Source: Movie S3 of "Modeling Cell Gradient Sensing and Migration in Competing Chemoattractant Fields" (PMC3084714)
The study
The authors build a two-dimensional computer model of how cells sense and migrate in one or more chemoattractant gradients, test the role of ligand-induced receptor desensitization, and compare the simulations with earlier neutrophil experiments.

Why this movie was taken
It is the experimental recording, not a simulation, set beside the model. Neutrophils (probably human; the species is not stated for this movie) are in a microfluidic device with two opposing linear gradients: IL-8 (0–6 nM over 350 µm) and LTB4 (0–5.3 nM over 350 µm). Single panel; IL-8 is labelled on the left and LTB4 on the right, presumably the high-concentration side of each. Cells appear orange on a dark background; the paper does not explain the colour, which may be added by image processing, and no fluorescent marker is mentioned. 90 frames; no clock or scale bar, and frame interval not given.

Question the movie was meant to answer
How do neutrophils in different parts of the field move when exposed to both gradients at once?

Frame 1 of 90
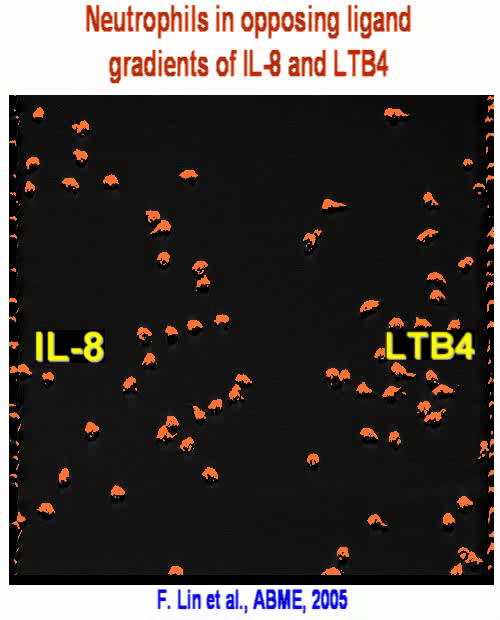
Neutrophils crawl up chemoattractant gradients by comparing receptor occupancy across their own length. IL-8 acts through CXCR1 and CXCR2, LTB4 through BLT1. From other work, these Gi-coupled receptors drive Rac and actin polymerization at the leading edge, while RhoA and myosin contract the rear, or uropod. Bound receptors also desensitize, so a cell close to a source may read that gradient poorly yet still sense the other attractant, whose receptors are less occupied. The opposing gradients test this: cells could climb to the nearer source, head for the farther one, or settle where the two pulls balance.

At the start, the neutrophils are scattered through both halves of the field, with a sparser zone between them, so cells begin with quite different mixtures of ligand. Many on the IL-8 side look compact, while several on the LTB4 side are elongated, with tapered ends pointing toward the LTB4 wall. If those tapers are uropods, these cells are already polarized toward IL-8, the distant source, but one frame cannot separate a tail from a leading protrusion, and the contrast highlights only part of each cell. Direction of travel, and whether the gradients were already established before this frame, remain unknown.

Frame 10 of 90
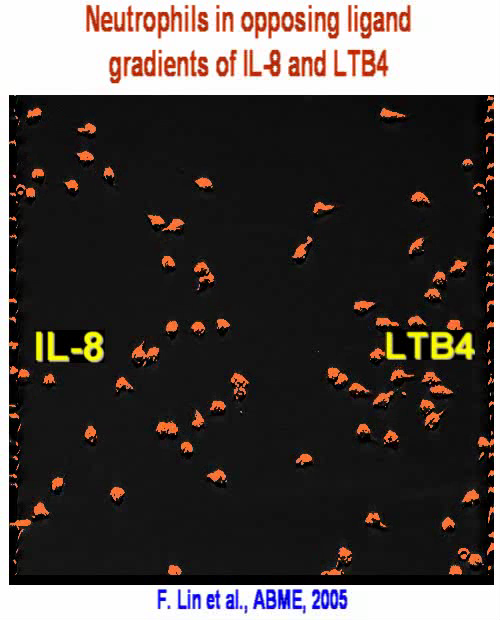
Neutrophils on the LTB4 side are now crawling away from the nearby LTB4 source and up the IL-8 gradient. Many advance by up to about one cell body, including those closest to the sparse middle zone. Their tapered ends trail toward LTB4, so these are uropods, as suspected, and the cells are polarized toward the distant source. A few near the LTB4 wall stay put or drift the other way, so the response is not uniform.

The IL-8 side is less coordinated. Several cells, mostly those farther from the wall, move toward LTB4, and a neighbouring pair now trails tapered rears toward IL-8. Others barely shift, and a few move toward IL-8.

This fits desensitization of the receptors for the nearer ligand, leaving those for the farther one better able to read direction. Receptor state is not visible, though, and a stronger IL-8 pull could also explain the asymmetry between the sides.

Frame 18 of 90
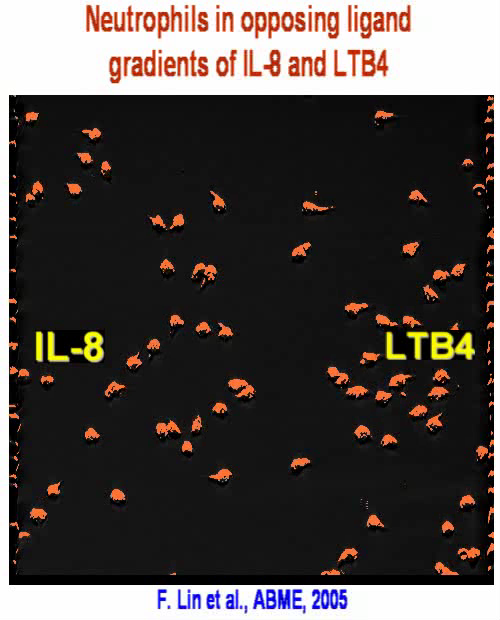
Neutrophils on both sides now show polarity toward the farther source, though few make much ground. The clearest case is on the IL-8 side: the cell above the central cluster, compact before, turns and crawls about one and a half body lengths, obliquely toward LTB4, with a narrow uropod behind it. Lower down, another cell shifts slightly toward LTB4 with its taper trailing toward IL-8, while one neighbour nearer the wall moves up IL-8 instead.

An unattached round body is swept along beside the IL-8 wall, several body lengths per frame, in the same cross-axis direction that the turning cell veers. Fluid is therefore probably flowing along the channel, as in flow-based gradient devices, where shear pushes cells across the gradient axis (PMC7158383).

On the LTB4 side, several cells edge toward IL-8 by about half a body length, uropods behind them. Of the two cells leading into the sparse zone, one advances with a long tail; the other shortens its tail with little net travel. The second may be pausing or meeting balanced cues.

This makes a purely dominant IL-8 pull less likely, but does not reveal receptor desensitization. Many cells barely move, and the middle remains sparse.

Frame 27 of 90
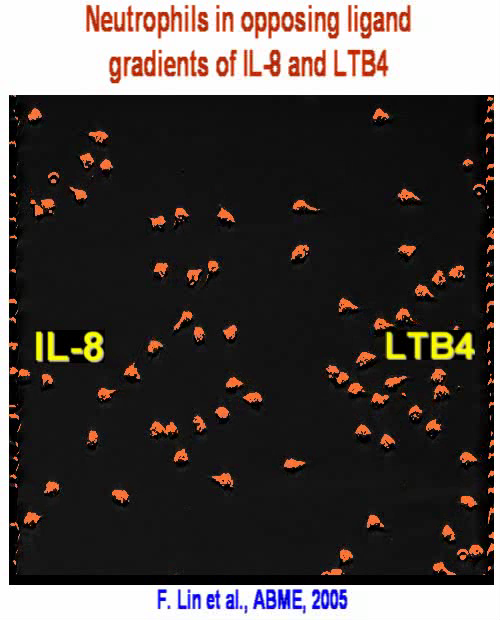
Neutrophils continue to migrate mainly toward the farther source, but slowly, with each cell keeping or losing its polarity independently. On the LTB4 side, the upper leading cell crawls another half to one body length into the sparse zone, its long uropod still trailing; several cells behind it edge toward IL-8. The other leading cell goes nowhere, losing its tail and becoming more compact. This supports pausing, perhaps as Rac and RhoA domains reorganize, though balanced cues could look the same.

On the IL-8 side, the cell that turned earlier keeps moving toward LTB4, now mostly across the gradient axis, and others, including a few near the wall, shift toward LTB4 with their rears toward IL-8. Exceptions persist: two polarized cells in the lower half, one of them close to the wall, climb toward IL-8 by about half a body length.

Two touching pairs separate, with one member of each moving toward LTB4 while its partner stays or drifts slightly toward IL-8. Neighbours meet nearly the same ligand mixture, so cell history, receptor state or chance probably matters; contact repulsion could also contribute.

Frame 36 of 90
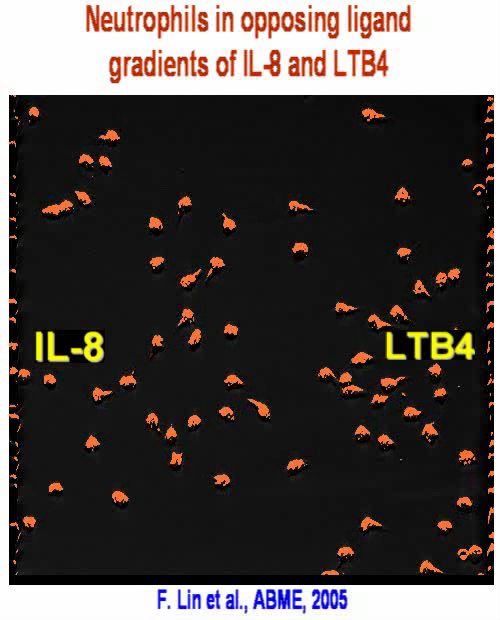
Neutrophils on the IL-8 side remain poorly aligned with the gradient axis, although their clearest moves are toward the farther source. At the inner edge of that cluster, a compact cell stretches and crawls about one body length obliquely toward LTB4, trailing a long uropod. Nearer the IL-8 wall, one cell moves almost a body length toward LTB4. Others have clear tails but travel largely across the axis, and two close neighbours polarize in opposite directions with their rears facing each other. Their polarity machinery is intact, so weak or conflicting directional input is a likely reason, though intrinsic turning would look similar.

On the LTB4 side, movement toward IL-8 is more uniform, led by cells near the upper and lower ends of the field. The long-tailed leader slows, and two other cells in the middle stay compact or lose their taper without net travel.

Another touching pair separates, but two cells near the IL-8 wall part only briefly, touch again, and advance about a body length toward LTB4 side by side, so contact does not always drive cells apart.

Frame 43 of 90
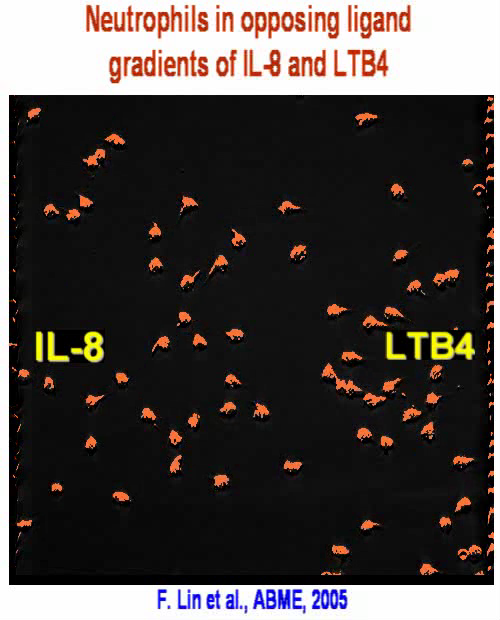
Neutrophils on the LTB4 side are still the better aligned, edging up the IL-8 gradient by up to about half a body length with uropods trailing toward LTB4. The long-tailed upper leader continues this slow advance, while its compact neighbour in the middle stays nearly in place. Behind them, a few cells bunch together, mainly where an advancing cell reaches a slower one.

On the IL-8 side, the stretched cell at the inner edge retracts its uropod while its front stalls, probably because rear myosin keeps contracting after forward protrusion stops. Higher up, another cell crawls about a body length obliquely toward LTB4, but three cells lower down edge up IL-8 instead. The oppositely polarized neighbours keep their tails yet barely move, so polarity alone does not ensure travel; slow rear detachment is one possible reason.

The joined pair near the IL-8 wall now separates, one partner moving toward LTB4, so their contact was only temporary.

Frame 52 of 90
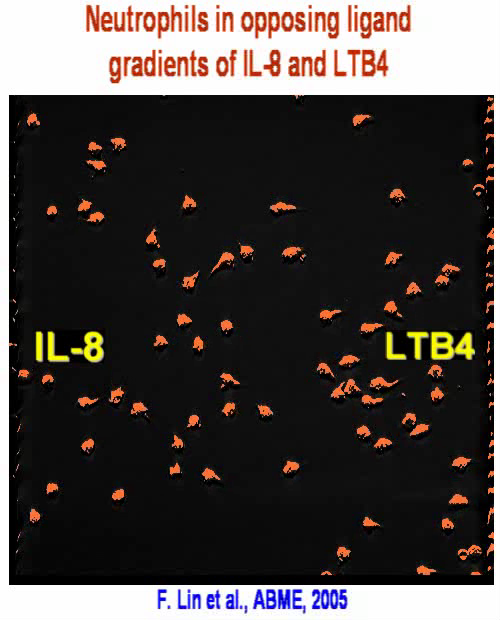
Neutrophils on the IL-8 side keep moving both ways along the gradient axis. In the upper part, one cell near the wall crawls about one and a half body lengths toward LTB4, passing a neighbour that stays nearly in place; another, at the inner edge, goes about one body length obliquely the same way. Of the oppositely polarized neighbours, the one facing LTB4 gains about a third of a body length with its long uropod stretched behind it. The cell that had stalled and drawn in its tail still makes almost no headway.

Lower down, several cells edge up IL-8 by about half a body length, uropods toward LTB4. Two of them have been creeping that way from early in the recording, so this is persistent travel rather than a sudden reversal. Desensitization to the nearer ligand alone would not predict it; a locally different ligand mixture, less occupied IL-8 receptors or directional memory could.

On the LTB4 side, progress toward IL-8 is steadier but slow. The long-tailed leader gains about half a body length, and its compact neighbour now elongates along the axis and edges forward, favouring a pause over lost responsiveness. In the bunch behind them, touching cells separate, while another advances with a lengthening uropod, consistent with slow rear release.

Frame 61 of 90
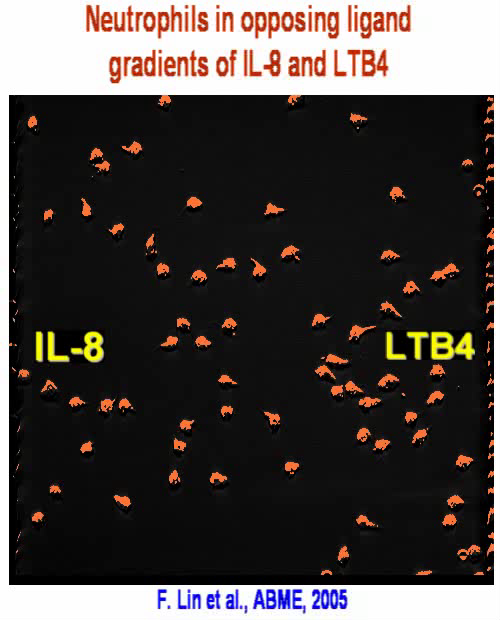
Neutrophils still crawl in stop-and-go cycles, with the LTB4-side population better aligned toward the distant source but advancing less than before. There, the long-tailed leader gains about half a body length toward IL-8 while its uropod shortens, and several cells behind it advance with rears toward LTB4. Within the bunch, two cells touch through much of the interval and then separate. The cell whose uropod had been lengthening pulls it in without advancing, even slipping slightly back, so weak front adhesion or stalled protrusion now seems as likely as slow rear release.

On the IL-8 side, the long-tailed cell facing LTB4 gradually draws in its uropod and gains only about a third of a body length, while the cell ahead of it turns obliquely and crawls about one and a half body lengths toward LTB4, trailing a new, narrow uropod. Nearer the wall, a cell leaves its partner and moves as far the same way. Lower down, three neighbours again climb up IL-8 by about a body length or less. This persistence makes brief random turning less likely, but a local ligand difference, receptor state or directional memory remain possible.

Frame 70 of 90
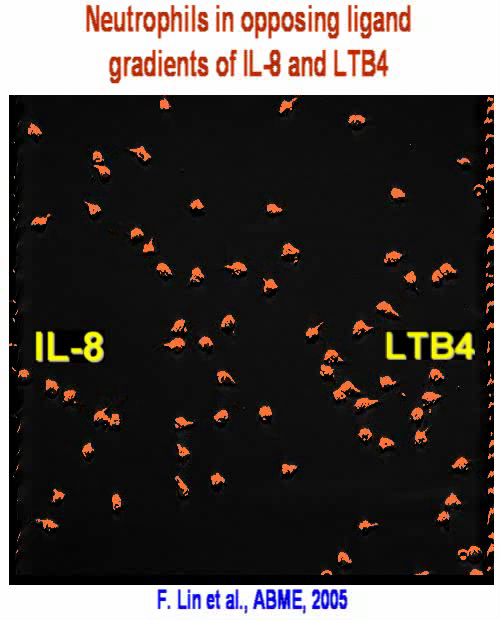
LTB4-side neutrophils remain polarized, but their advance toward IL-8 nearly stops: the group's mean gain falls to about a quarter of what it was up to frame 52. One cell at the inner edge still crawls nearly a body length obliquely toward IL-8, while most others shift only slightly with uropods toward LTB4. A long-tailed neighbour first rounds up near its rear, then re-forms a tail on the LTB4 side and regains little ground. Its front probably lost grip or stalled, yet its directional memory or gradient reading survived.

On the IL-8 side, two upper cells crawl more than a body length toward LTB4, one withdrawing its uropod as it goes. In the lower middle, a cell with its tail toward IL-8 curls, stretches, then rounds up nearer its old rear: contraction there probably pulled the front back. Others still move up IL-8, including one near the wall.

Many oblique paths, and the net drift of the IL-8-side group, share the cross-axis direction in which the unattached body was swept earlier, so flow along the channel is probably adding to the chemical cues.

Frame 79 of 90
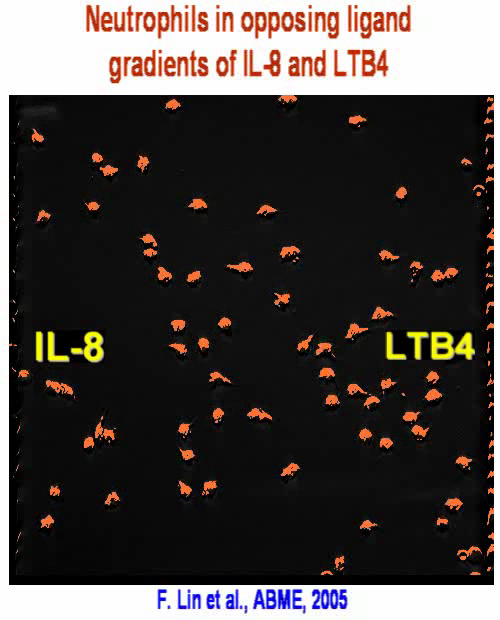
A few neutrophils from each side now approach one another across the sparse middle, while the groups behind them no longer advance together. A cell at the inner edge of the IL-8 side crawls about a body length obliquely toward LTB4, then draws in its uropod. At the inner edge of the LTB4 side, a cell with a long uropod advances obliquely toward IL-8, and a neighbour closes in behind it.

The lower-middle cell from the IL-8 side, which had been heading for LTB4 before it rounded up, stays round for most of the interval and then elongates toward IL-8 with its rear toward LTB4. Its polarity has flipped, so it can still respond but has changed target. In other opposing IL-8 and LTB4 gradients, neutrophils also reverse near mid-channel, perhaps by locking onto one cue at a time (PMC3897492); chance re-polarization after rounding is possible here.

In the LTB4-side bunch, a touching pair separates as one partner advances and the other slips slightly back. Nearer the LTB4 wall, one cell moves obliquely toward LTB4.

Nearer the IL-8 wall, a cell travels across the axis with the presumed flow, stretching a long uropod behind it, while a neighbour below crawls the opposite way. Flow therefore biases paths without dictating them; local turning or cell-to-cell signals may add to it.

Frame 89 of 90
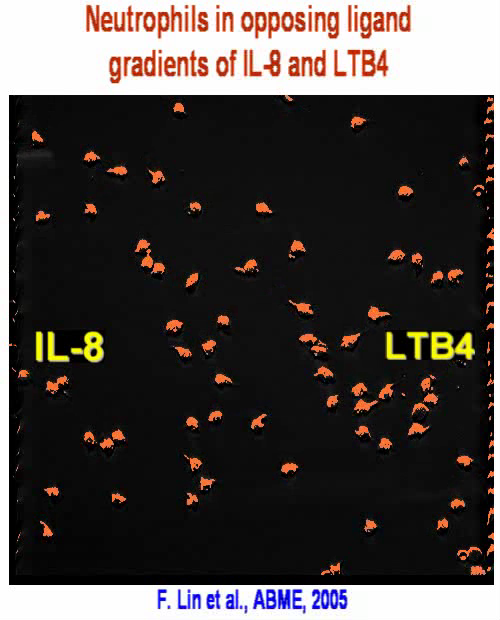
Neutrophils at the inner edge of the IL-8 side still head for LTB4, but the LTB4-side group has stopped gaining ground toward IL-8: about as many of its cells now shift one way as the other. The IL-8-side cell that drew in its uropod re-extends one toward IL-8 and crawls just over a body length toward LTB4, nearing the inner edge of the opposite group. Higher up, a second cell travels obliquely the same way, tail behind it.

The LTB4-side cell it is approaching shortens its long uropod and makes no headway, its neighbour now touching it from behind. The lower-middle cell that had flipped toward IL-8 also contracts to a compact body with a thin taper toward LTB4, without advancing. Near the middle the two pulls may nearly cancel, but ordinary pausing looks the same. On the lower IL-8 side, three cells that met nearer the wall stay close together, and the two that had climbed farthest shift back toward LTB4.

Farther back, LTB4-side cells keep tails mostly toward LTB4 yet shift little. Directional gain has faded more than polarity. The movie thus supports attraction to the distant source, as receptor desensitization would predict, but shows neither receptor state nor a settled central band.

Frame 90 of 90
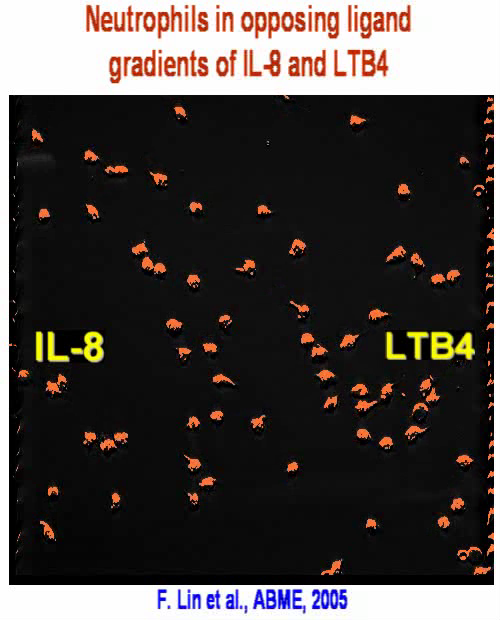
The neutrophils barely change over this single frame step: outlines shift by a fraction of a body length, too little to show new travel. Polarity outlasts that step. The IL-8-side cell that nearly crossed the sparse zone still has its narrow uropod toward IL-8, and many LTB4-side cells keep theirs toward LTB4. An exception on the IL-8 side, near its inner edge, still tapers toward LTB4, as if climbing the nearby IL-8 gradient.

The lower-middle cell that flipped its polarity keeps a short taper toward LTB4. It has probably stalled without losing its new front-rear axis.

The recording therefore ends with cells still polarized in both directions and no settled central band. Longer tracking, or blocking receptor desensitization, would be needed to tell whether desensitization steers the cells or the two pulls simply differ in strength.

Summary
Neutrophils read IL-8 through CXCR1/CXCR2 and LTB4 through BLT1. In other work, these receptors guide actin protrusion at the front while myosin contracts the rear. Cells here faced both ligands at once, from opposite sides.

By frame 10, many LTB4-side cells were crawling toward IL-8 with uropods trailing behind. They kept this up until about frame 60, then made almost no further progress although they kept moving and stayed polarized. The IL-8 side was mixed from the start: upper cells tended to crawl toward LTB4, often obliquely, while a few lower cells crept up IL-8 almost throughout. Cells moved in stop-and-go cycles, separating from or joining neighbours and sometimes pulling in their fronts or tails. One IL-8-side cell crossed the middle and by frame 89 neared the opposing group; another, in the lower middle, flipped its polarity from LTB4 to IL-8 by frame 79. The recording ended with cells polarized both ways and no settled central band.

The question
The movie answers the question partly. On the LTB4 side, 12 of 28 tracked cells moved more than a body length toward IL-8 and none moved that far the other way. On the IL-8 side, 10 of 32 moved more than a body length toward LTB4 and 5 moved that far toward IL-8. The preference for LTB4 was in the upper half (7 against 2) and absent in the lower half (3 against 3). All ten tracked cells that started nearest the IL-8 wall stayed or moved away from it; the cells that climbed IL-8 started farther in. Many cells in every region made little net progress, and too few reached the middle to establish a balance point. The directions fit receptor desensitization, but receptor state is not visible, and the missing frame interval prevents true speeds from being measured.

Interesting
1. The LTB4-side group loses direction rather than motility. Its mean gain toward IL-8 is about 0.6 body length in each of the first two thirds of the movie but about 0.1 in the last, while total displacement falls only by about a quarter. The upper leader slows as it nears the midline, but most of the group is still well short of it, so balanced pulls do not explain everything; adaptation or a changing gradient could. Neutrophils in other opposing IL-8 and LTB4 gradients first head for the distant source and later reverse repeatedly, which adaptation models alone did not reproduce (PMC3897492). Confidence in the loss is high, in the cause low. Longer tracking and gradient dyes would help.

2. Three lower IL-8-side cells climb IL-8 from about a quarter to a third of the way across and end in small groups near the wall. Neutrophils can secrete LTB4 and relay signals (PMC8262914), so neighbours could recruit one another, though flow would wash secreted signals away; IL-8 receptors less occupied at that distance are an alternative. Confidence is low. Blocking LTB4 synthesis while keeping the imposed gradient would test this.

3. Cells on both sides drift across the gradient axis in one shared direction: on the IL-8 side, 14 of 32 moved more than a body length that way and 2 the opposite way. In frames 9–14 an unattached round body is swept rapidly in the same direction. Flow along the channel is therefore likely, and shear is known to affect cells in flow-based devices (PMC7158383). Confidence in the bias is high, in flow as its cause moderate; a gradient tilted along the channel could add to it. Tracer beads, gradient dyes and reversed ligand positions would help.

